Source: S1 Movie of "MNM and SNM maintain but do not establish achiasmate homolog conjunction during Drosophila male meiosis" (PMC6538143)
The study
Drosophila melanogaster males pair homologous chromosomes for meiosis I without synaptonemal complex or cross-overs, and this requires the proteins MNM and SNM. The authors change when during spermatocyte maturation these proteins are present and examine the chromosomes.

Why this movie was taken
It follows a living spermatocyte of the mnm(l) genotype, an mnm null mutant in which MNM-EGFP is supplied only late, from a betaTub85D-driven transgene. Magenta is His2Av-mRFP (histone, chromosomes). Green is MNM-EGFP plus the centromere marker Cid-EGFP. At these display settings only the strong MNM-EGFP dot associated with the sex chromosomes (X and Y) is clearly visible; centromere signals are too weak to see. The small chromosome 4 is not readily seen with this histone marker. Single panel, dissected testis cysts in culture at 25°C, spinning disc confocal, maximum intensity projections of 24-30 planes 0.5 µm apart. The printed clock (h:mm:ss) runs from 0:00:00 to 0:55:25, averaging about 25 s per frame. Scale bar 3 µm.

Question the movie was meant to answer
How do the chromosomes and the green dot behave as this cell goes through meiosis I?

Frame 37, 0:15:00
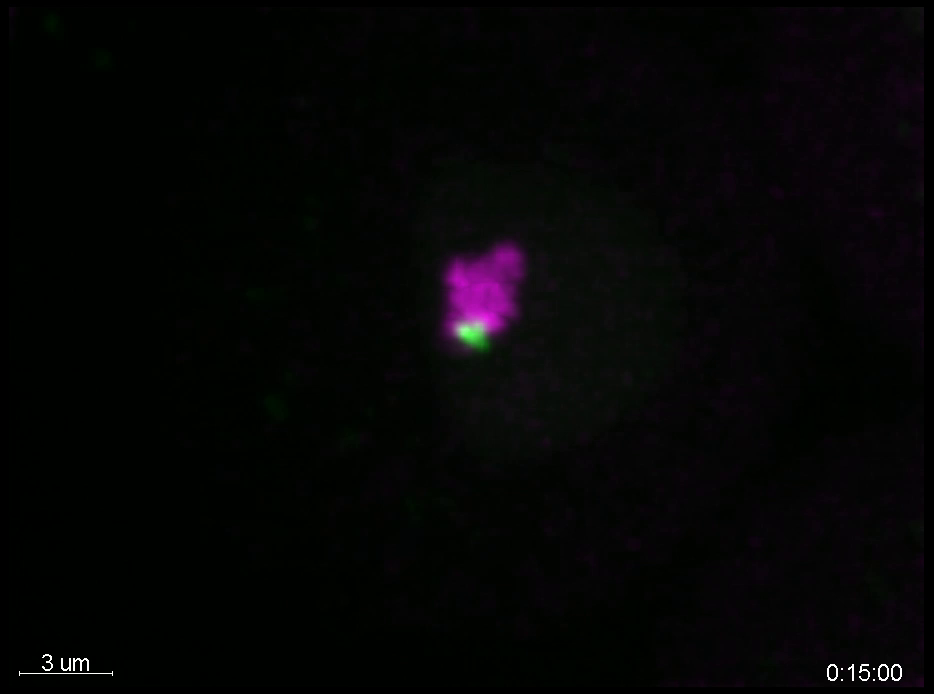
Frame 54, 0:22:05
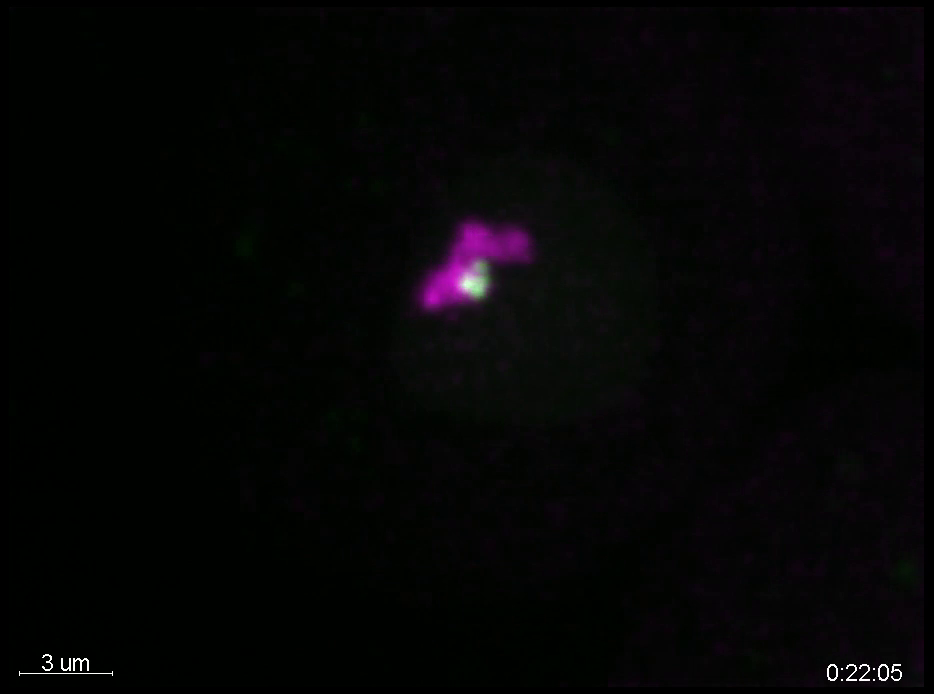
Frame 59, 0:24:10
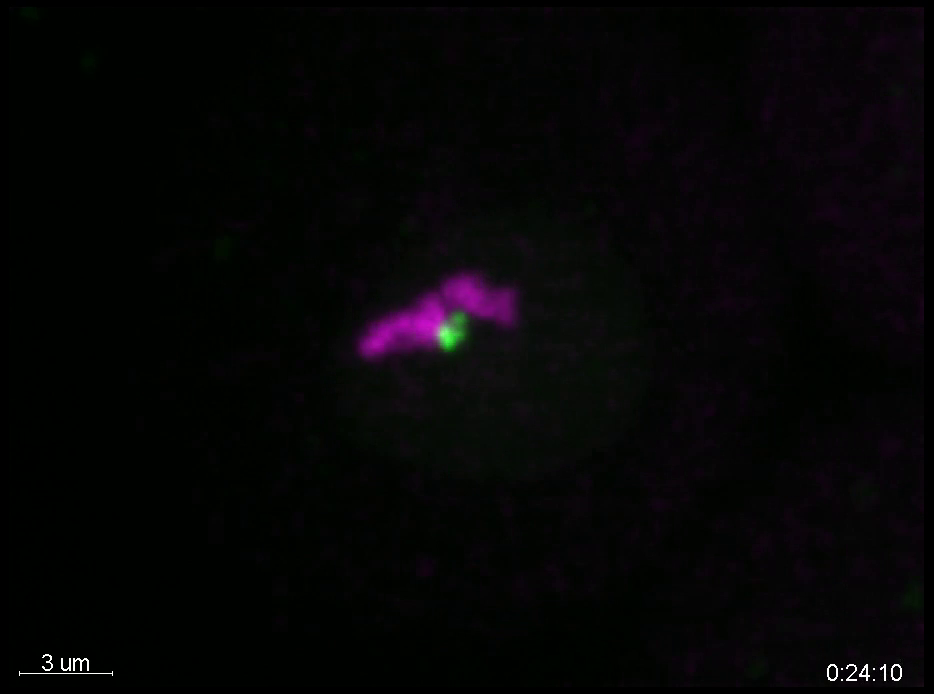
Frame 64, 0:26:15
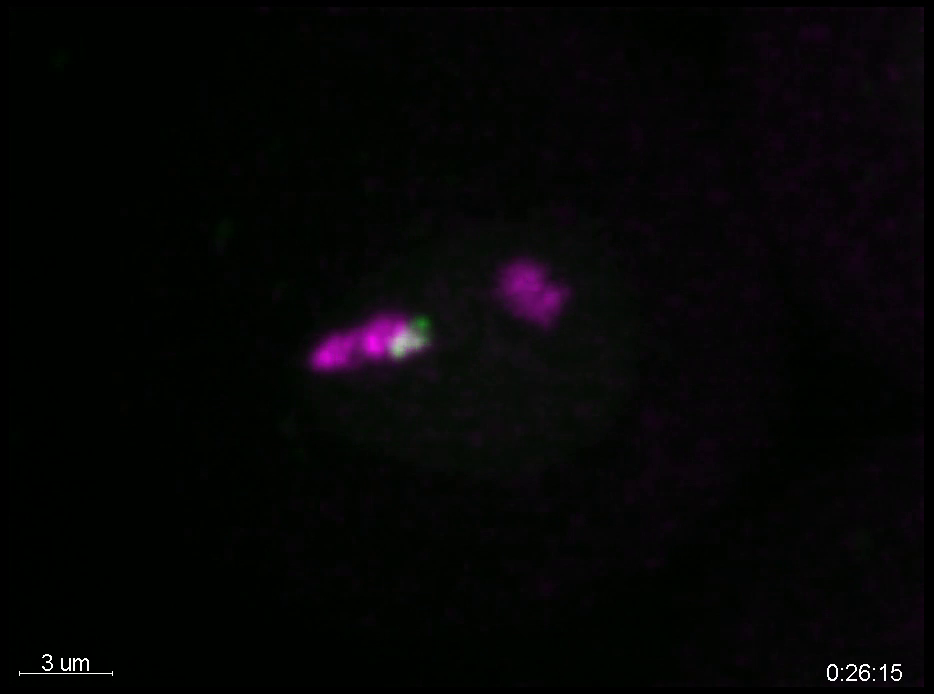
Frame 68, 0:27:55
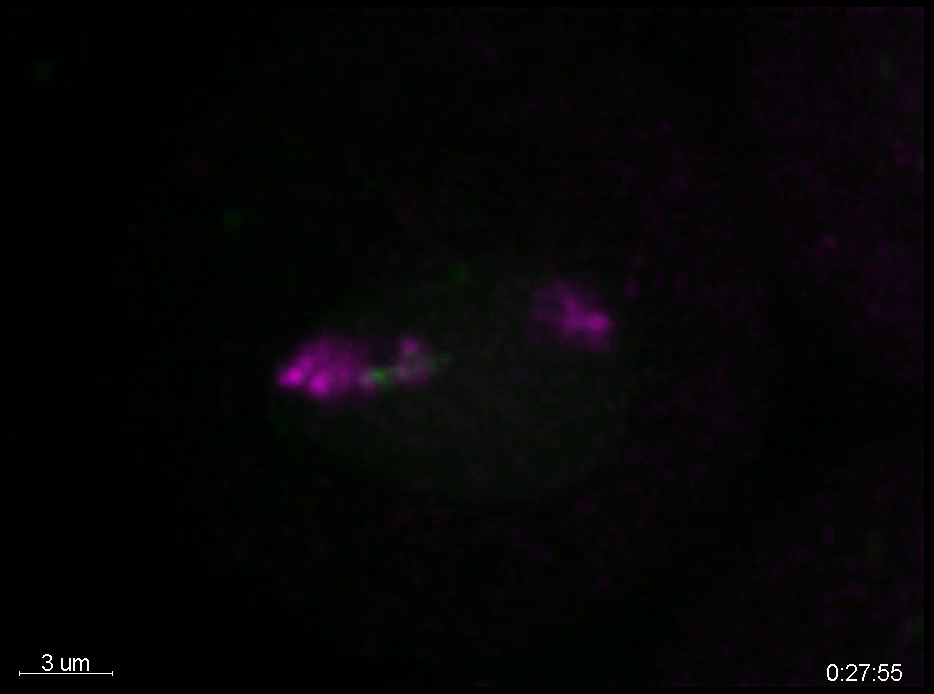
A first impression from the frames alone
Chromatin draws out along the future segregation axis 7-8 min before a gap opens. Seen: from about 17:05 one lobe projects from each end of the cluster. These lobes persist and lengthen through 18:45, 20:25 and 22:05, and the cluster becomes a bent band. That band lies roughly along the line on which the two groups part at about 25:00. A normal metaphase I plate should lie across the spindle axis, not along it. Established: control bivalents stretch for only 1-2 min before the autosomes separate. Inference: one or more autosomal pairs may be weakly held and may stretch, or even part, inside the overlapping cluster well before anaphase. The 'slow stretch from about 23 min' would then be the end of a longer process. The clean-looking autosome split could hide a partial loss of linkage. Alternatives are a tilted plate seen edge-on, staggered bivalents, or spindle turning.

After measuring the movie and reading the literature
Early chromosome stretching mostly reflects a turning cluster
In this one cell the lobes on the chromosome cluster are real, but the cluster does not clearly lengthen until about 4 minutes before the gap opens; before that the cluster and its surroundings mostly turn in the picture, and the last two minutes resemble the normal stretch before separation.

What this claim most needs, depth stacks, spindle poles and homologous centromere distances beside an intact control, cannot be had from these files. The conclusion rests on one projected cell.

The first reader saw the chromosome cluster of a 'rescued' mnm(l) spermatocyte grow lobes at 17 min and draw out along the later direction of segregation, and suggested that autosomal pairs were yielding well before anaphase. The lobes are there. The upper-right one is stable from about frame 38-42; the lower-left one comes and goes before settling at about frame 48. By frames 52-58 the cluster is a bent band.

The early drawing-out is not a lengthening. The long axis stays at 3.45 um from 12 to 19 min, is 3.57 um at 19-20.6 min, then climbs slowly to 4.06 um by 22-23 min and quickly after 23.0 min. Single-break onset is 20.7 min, 4.3 min before the gap; a two-break fit allows a slow start at 18.8. Measured along a fixed later axis the cluster does extend from about 15 min, which favours the reader, but only back to its 8-10 min length. What changes is angle. Turning the frame-38 chromatin rigidly by 22 degrees reproduces frame 50 better than no turn (0.968 against 0.914), and the spindle-region outline turns the same way by 20-30 degrees. The agreement is slow: frame-to-frame correlation is only 0.28. I infer that the figure turns in projection, one of the reader's own alternatives. What turns it is untested. Calling the outline's corners poles would conflict with the equator drawn in Fig 4E, so the true axis at 16:40 is unsettled; size is flat both along and across that line until 20.4 min.

The fast stretch begins about 2 min before the gap. In normally conjoined cells, bivalents stretch for 1-2 min before rapid separation (PMC7529252), so this part looks ordinary. A slow gain of 0.4-0.6 um before 23 min remains. Tilt, sliding bivalents or slightly weak linkage could each cause it; Cid signals could not be recovered. The roughly 1:2 chromatin split fits two autosomal homologues against two plus XY, but also other segregations.

The paper shows this cell in Fig 4E, lobe included, among 8 of 15 apparently normal divisions; premature autosome splitting is reported for the other 7. S2 Movie cannot test autosomes because they are already apart; its single XY pair stretches abruptly.

Verdict: lobes confirmed, timing overstated, partial loss of linkage not supported but not excluded.

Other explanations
(1) Weak autosomal linkage that stretches slowly from about 19-20.5 min (not 17): about 0.15. FOR: a slow phase before the fast one; 7 of 15 mnm(l) cells split autosomal bivalents prematurely. AGAINST: no gap or thin bridge is seen; the authors scored this cell among 8 of 15 apparently normal ones. Not decided: Cid dots could not be recovered. (2) An autosomal pair already parted inside the overlap at 17 min: about 0.05. AGAINST: no lengthening from 17 to 19 min. A projection cannot exclude it, and the 1:2 split would also fit whole bivalents going to opposite poles. (3) Static plate seen edge-on, without turning: about 0.05. AGAINST: the axis turns by about 40 deg. (4) Noise, splice, saturation or thresholding: about 0.03. No duplicate frames, and three thresholds agree.

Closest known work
Nearest: PMC7529252 (2020; passages and one section opened): slow initial poleward movement gives stretched bivalents 1-2 min before rapid autosome separation, XY slightly later. Same: the 23-25 min stretch and XY lag. Differs: normal conjunction; centromere distances plotted (S7 Fig; legend read, figure not seen). PMC5957430 (2018; opened in part): in normal metaphase I the kinetochore pairs of a bivalent stay aligned with the spindle axis at a stable separation; in mnm null, univalents form by the start of prometaphase B. No multi-minute stretch in the passages read. PMC9767379 (2022; passages opened): partly defective conjunction gives premature separation in prometaphase. PMC6538143 (source, opened): premature splitting in other mnm(l) cells. Left as new: only an unexplained slow gain of up to 0.6 um in one cell.

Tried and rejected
Ellipse fit of the green haze: nearly round before about 23 min, so its angle is unreliable; replaced by outline registration and corner tracking. Frame 36 in a check gave a false 15.8 um length from a stray object; removed in a check. High-gain green for Cid at lobe tips: no dependable dots. The second haze corner jumps at 20.8 and 24.2 min, so chord values after 20.4 min were not used. Raw corner-chromatin r=0.94 rejected as proof, since it falls to 0.28 frame to frame. S2 Movie as autosome control: already univalents.

